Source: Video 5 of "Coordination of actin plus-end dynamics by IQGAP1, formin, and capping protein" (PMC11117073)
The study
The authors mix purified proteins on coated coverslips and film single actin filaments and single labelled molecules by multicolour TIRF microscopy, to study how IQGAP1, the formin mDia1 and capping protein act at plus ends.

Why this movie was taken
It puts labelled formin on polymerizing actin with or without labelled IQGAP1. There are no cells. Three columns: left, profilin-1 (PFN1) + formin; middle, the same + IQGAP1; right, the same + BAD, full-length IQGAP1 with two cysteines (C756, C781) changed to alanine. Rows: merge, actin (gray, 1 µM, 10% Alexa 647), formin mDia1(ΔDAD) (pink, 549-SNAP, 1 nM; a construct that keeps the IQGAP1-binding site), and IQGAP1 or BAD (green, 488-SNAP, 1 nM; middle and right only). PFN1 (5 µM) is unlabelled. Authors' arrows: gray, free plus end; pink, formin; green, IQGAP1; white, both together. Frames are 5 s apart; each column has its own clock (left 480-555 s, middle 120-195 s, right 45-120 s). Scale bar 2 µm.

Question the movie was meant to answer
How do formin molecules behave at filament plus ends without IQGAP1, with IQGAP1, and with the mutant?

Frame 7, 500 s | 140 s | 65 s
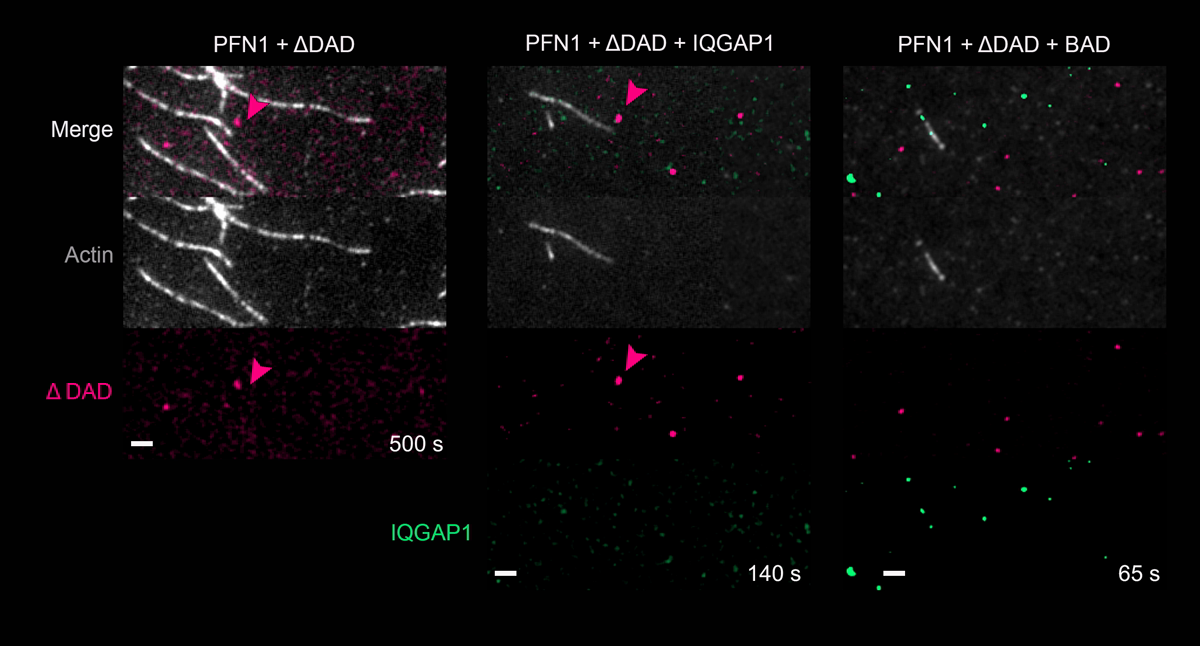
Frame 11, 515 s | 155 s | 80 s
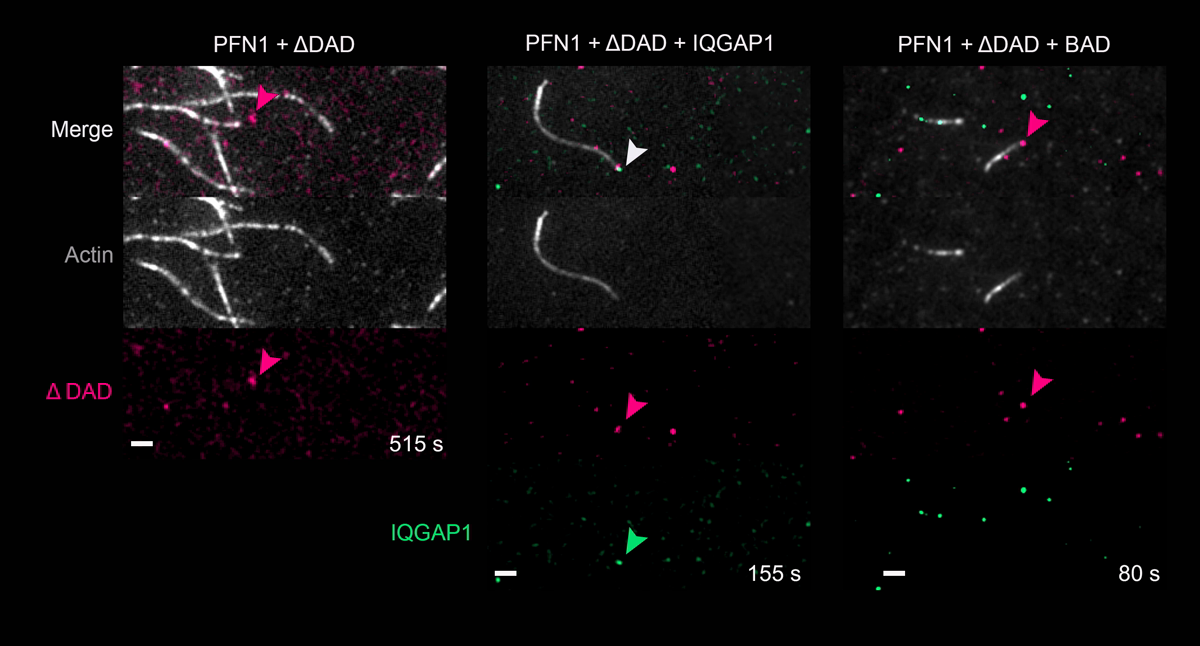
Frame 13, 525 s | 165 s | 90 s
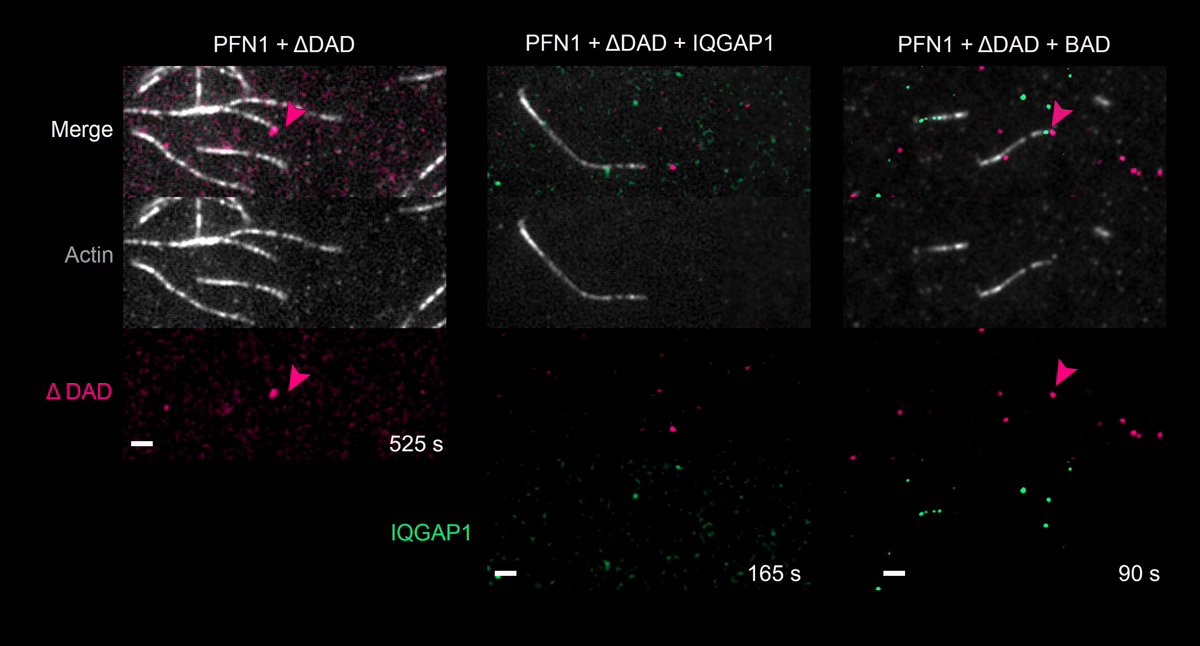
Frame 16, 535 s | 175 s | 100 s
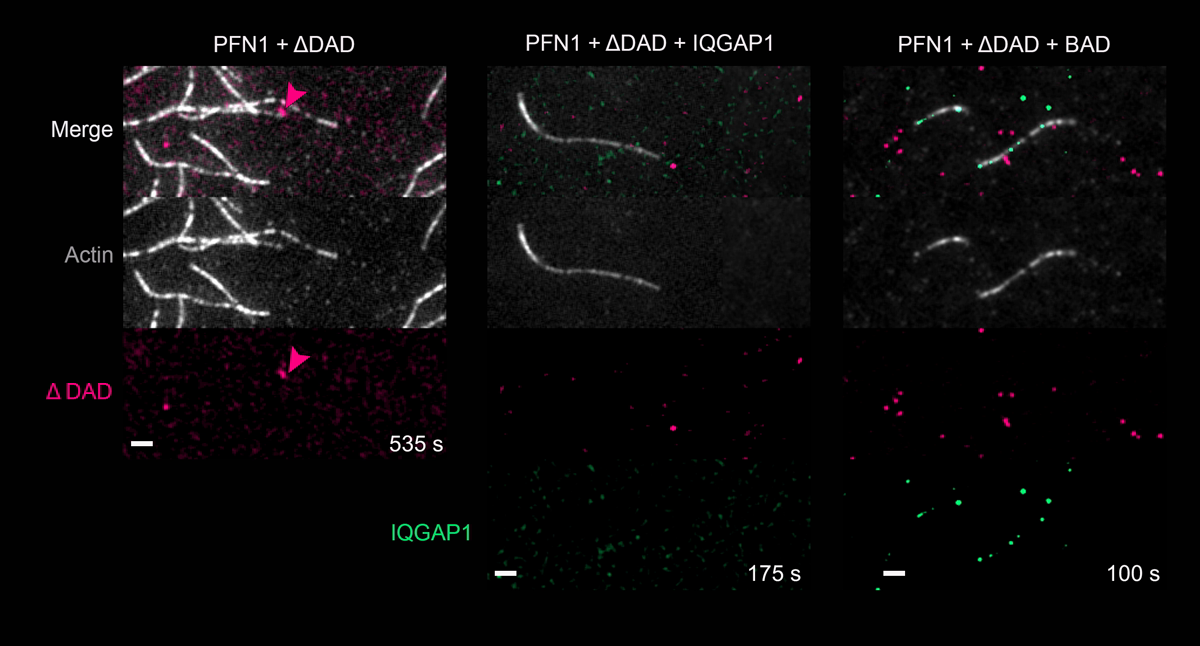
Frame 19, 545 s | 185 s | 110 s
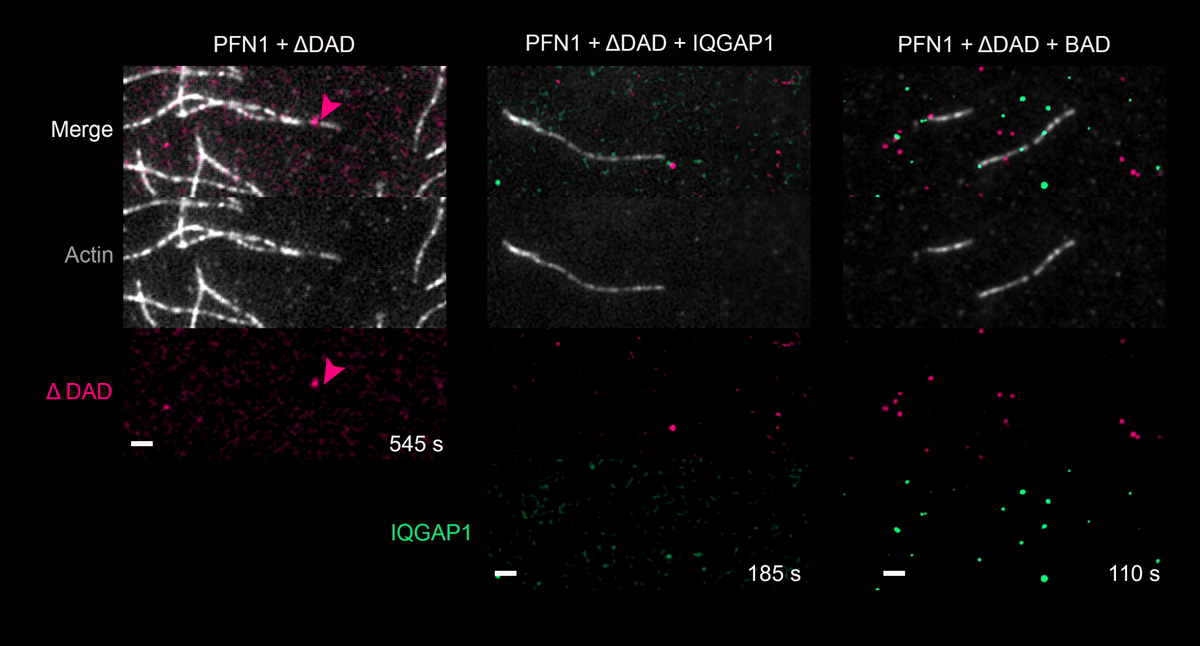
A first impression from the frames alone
IQGAP1 joins a formin already on the plus end, moves with it, and both are gone within 10 s, when growth collapses. Frames show formin alone on the tip through 150 s, both proteins at 155 and 160 s after the tip moved about 2.5-3 µm, and neither at 165 s. Growth then falls from about 2.6 to about 0.5 µm per 10 s. Joint movement argues against chance overlap, and the rate drop argues against formin bleaching. Inference: a short-lived ternary complex (end, formin, IQGAP1) resolves by losing both proteins, so IQGAP1 acts as a displacer that does not stay behind as a cap. It is one event, and formin leaves without visible partner in the BAD column, so coincidence remains possible.

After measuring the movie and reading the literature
IQGAP1 joins formin, then both leave the tip
On one growing actin filament (1 of 1 watched), an IQGAP1 molecule is seen with the growth-promoting formin for two frames while growth stays fast, then both are gone and growth drops to roughly a bare end's rate; it is the very example the authors published, and one event cannot show that IQGAP1 caused the loss.

Formins sit on the growing end of an actin filament and speed its growth. The first reader saw IQGAP1 join such an end and both proteins vanish as growth collapsed, and read IQGAP1 as a displacer. First, what cannot be tested: cause. That needs loss times aligned to many arrivals, and this movie has one. The control inside it does not help specificity: in the mutant column, formin disappeared between 95 and 100 s, soon after the mutant protein landed 0.7 µm behind it, and that filament slowed just as sharply.

The observation itself stands, in 1 of 1 event. Formin follows the tip from 120 to 160 s. IQGAP1 is at noise level until 150 s, then the brightest spot of its channel at 155 s and second brightest at 160 s, both at the tip. By 165 s neither is there. No match in 32,392 shifted placements makes chance overlap unlikely. At 160 s, however, the two spots are 0.6 µm apart, so binding to the same end is inferred.

Growth was 1.22 ± 0.18 µm per 5 s with formin alone, 1.27 in the single step with both proteins seen at each end, and 0.17 ± 0.20 after loss, with a best break at 165 s. Spot loss and slowdown together make bleaching unlikely; an immobile formin stayed bright throughout. The later mean rate, about 13 subunits/s, fits a bare end better than a lasting cap, though a short pause right after loss is possible, as IQGAP1 alone causes pauses of about 20 s.

In the published dwell curves formin here typically stays tens of seconds, so loss soon after an arrival is not rare. In Video 6, with a formin lacking the IQGAP1 site, an IQGAP1 cluster is left behind and formin stays, again in one filament.

The source paper already reports the event. Fig. 4E shows this filament, asterisks 160 s as likely displacement, and enlarges it; the text says colocalization directly preceded formin loss. Dwell times on growing filaments (Fig. 4F) and on seeds (Fig. 5E) support the general claim. None of the figures I viewed gives a growth rate for the joint state.

Formin and capping protein also share ends, but those do not grow; CAP1 promotes formin loss with a similar slowdown. What is left as new is one 5-s step at full speed with both proteins present. Real, published, and low in interest.

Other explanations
1. Formin left on its own, IQGAP1 coincidental or carried off: about 35%. For: n=1; the published dwell here has a median of roughly 35 s (read by eye from Fig. 4F), so loss in any 5-s step is not rare; in the BAD column formin vanished between 95 and 100 s and length went only from 10.4 µm (95 s) to 11.4-11.7 µm (120 s) after gaining about 6 µm from 80 to 95 s. So the slowdown reports formin loss, whatever its cause. That BAD stayed on the filament side while the tip grew on.
2. Formin bleached: under 5%, as growth broke at the same time.
3. Chance overlap: about 5%. Against, bright in both frames and 0 of 32,392 shifts; only 3 IQGAP1 spots above 140 were found in the field outside these two (or their sites) over 16 time points, by my count of a check fewer still (143 at 130 s, 174 at 160 s).
4. IQGAP1 on the filament side near the tip, not on the end: about 15%. For: 0.6 µm separation at 160 s. Sequential colour capture of a swinging tip could also give this. Against: the tip grew 1.3 µm in 5 s, yet IQGAP1 was still within 0.5 µm of it; it could have been a second side-binding molecule.
5. IQGAP1 slows or caps the end: not seen during the joint step (1.27 vs 1.22 µm per 5 s). An unlabelled or dim IQGAP1 pausing the end after 165 s is not excluded.

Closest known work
Nearest: PMC11117073 (source; passages opened): same event, same conclusion. Left over: only the growth rate in the joint state, from one step.
PMC4660045 (passages opened): mDia1 and capping protein share the end; growth is zero meanwhile, and either can leave. Same: formin lost through a joint complex. Differs: here the end grew at formin speed in the one joint step.
PMC10692737 (passages opened): CAP1 promotes mDia1 loss from growing ends, scored as a drop from above 30 to below 14 subunits/s. Same rate signature; CAP1 not shown as a single molecule at the end in the passages read, and formin slowed beforehand.
PMC10326068 (passages opened): joint formin-capping protein-twinfilin complex of about 1 s from which capping protein leaves. Same: short joint stay ending in removal; different proteins.
PMC4660058 (abstract only): formin and capping protein bind one end together.

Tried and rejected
Repeated frames as false persistence: rejected. Bleed-through of formin into green: tip green stays low at 120-150 s despite bright formin. The immobile formin has weak green beside it (18-110), so fainter pairings are not trusted; green of 64 near the tip at 125 s is diffuse and not counted. High thresholds broke the skeleton after 165 s; the median over thresholds was used. The immobile formin shifts about 13 px in y over 75 s, a slow drift that does not alter contour length. The first BAD trace picked a fragment and was redone. The Fig. 4E bar gives roughly 12 µm at 160 s by eye against 13.8 here, so absolute rates may be 15-25% off; ratios stand. Left-column growth was not measured.

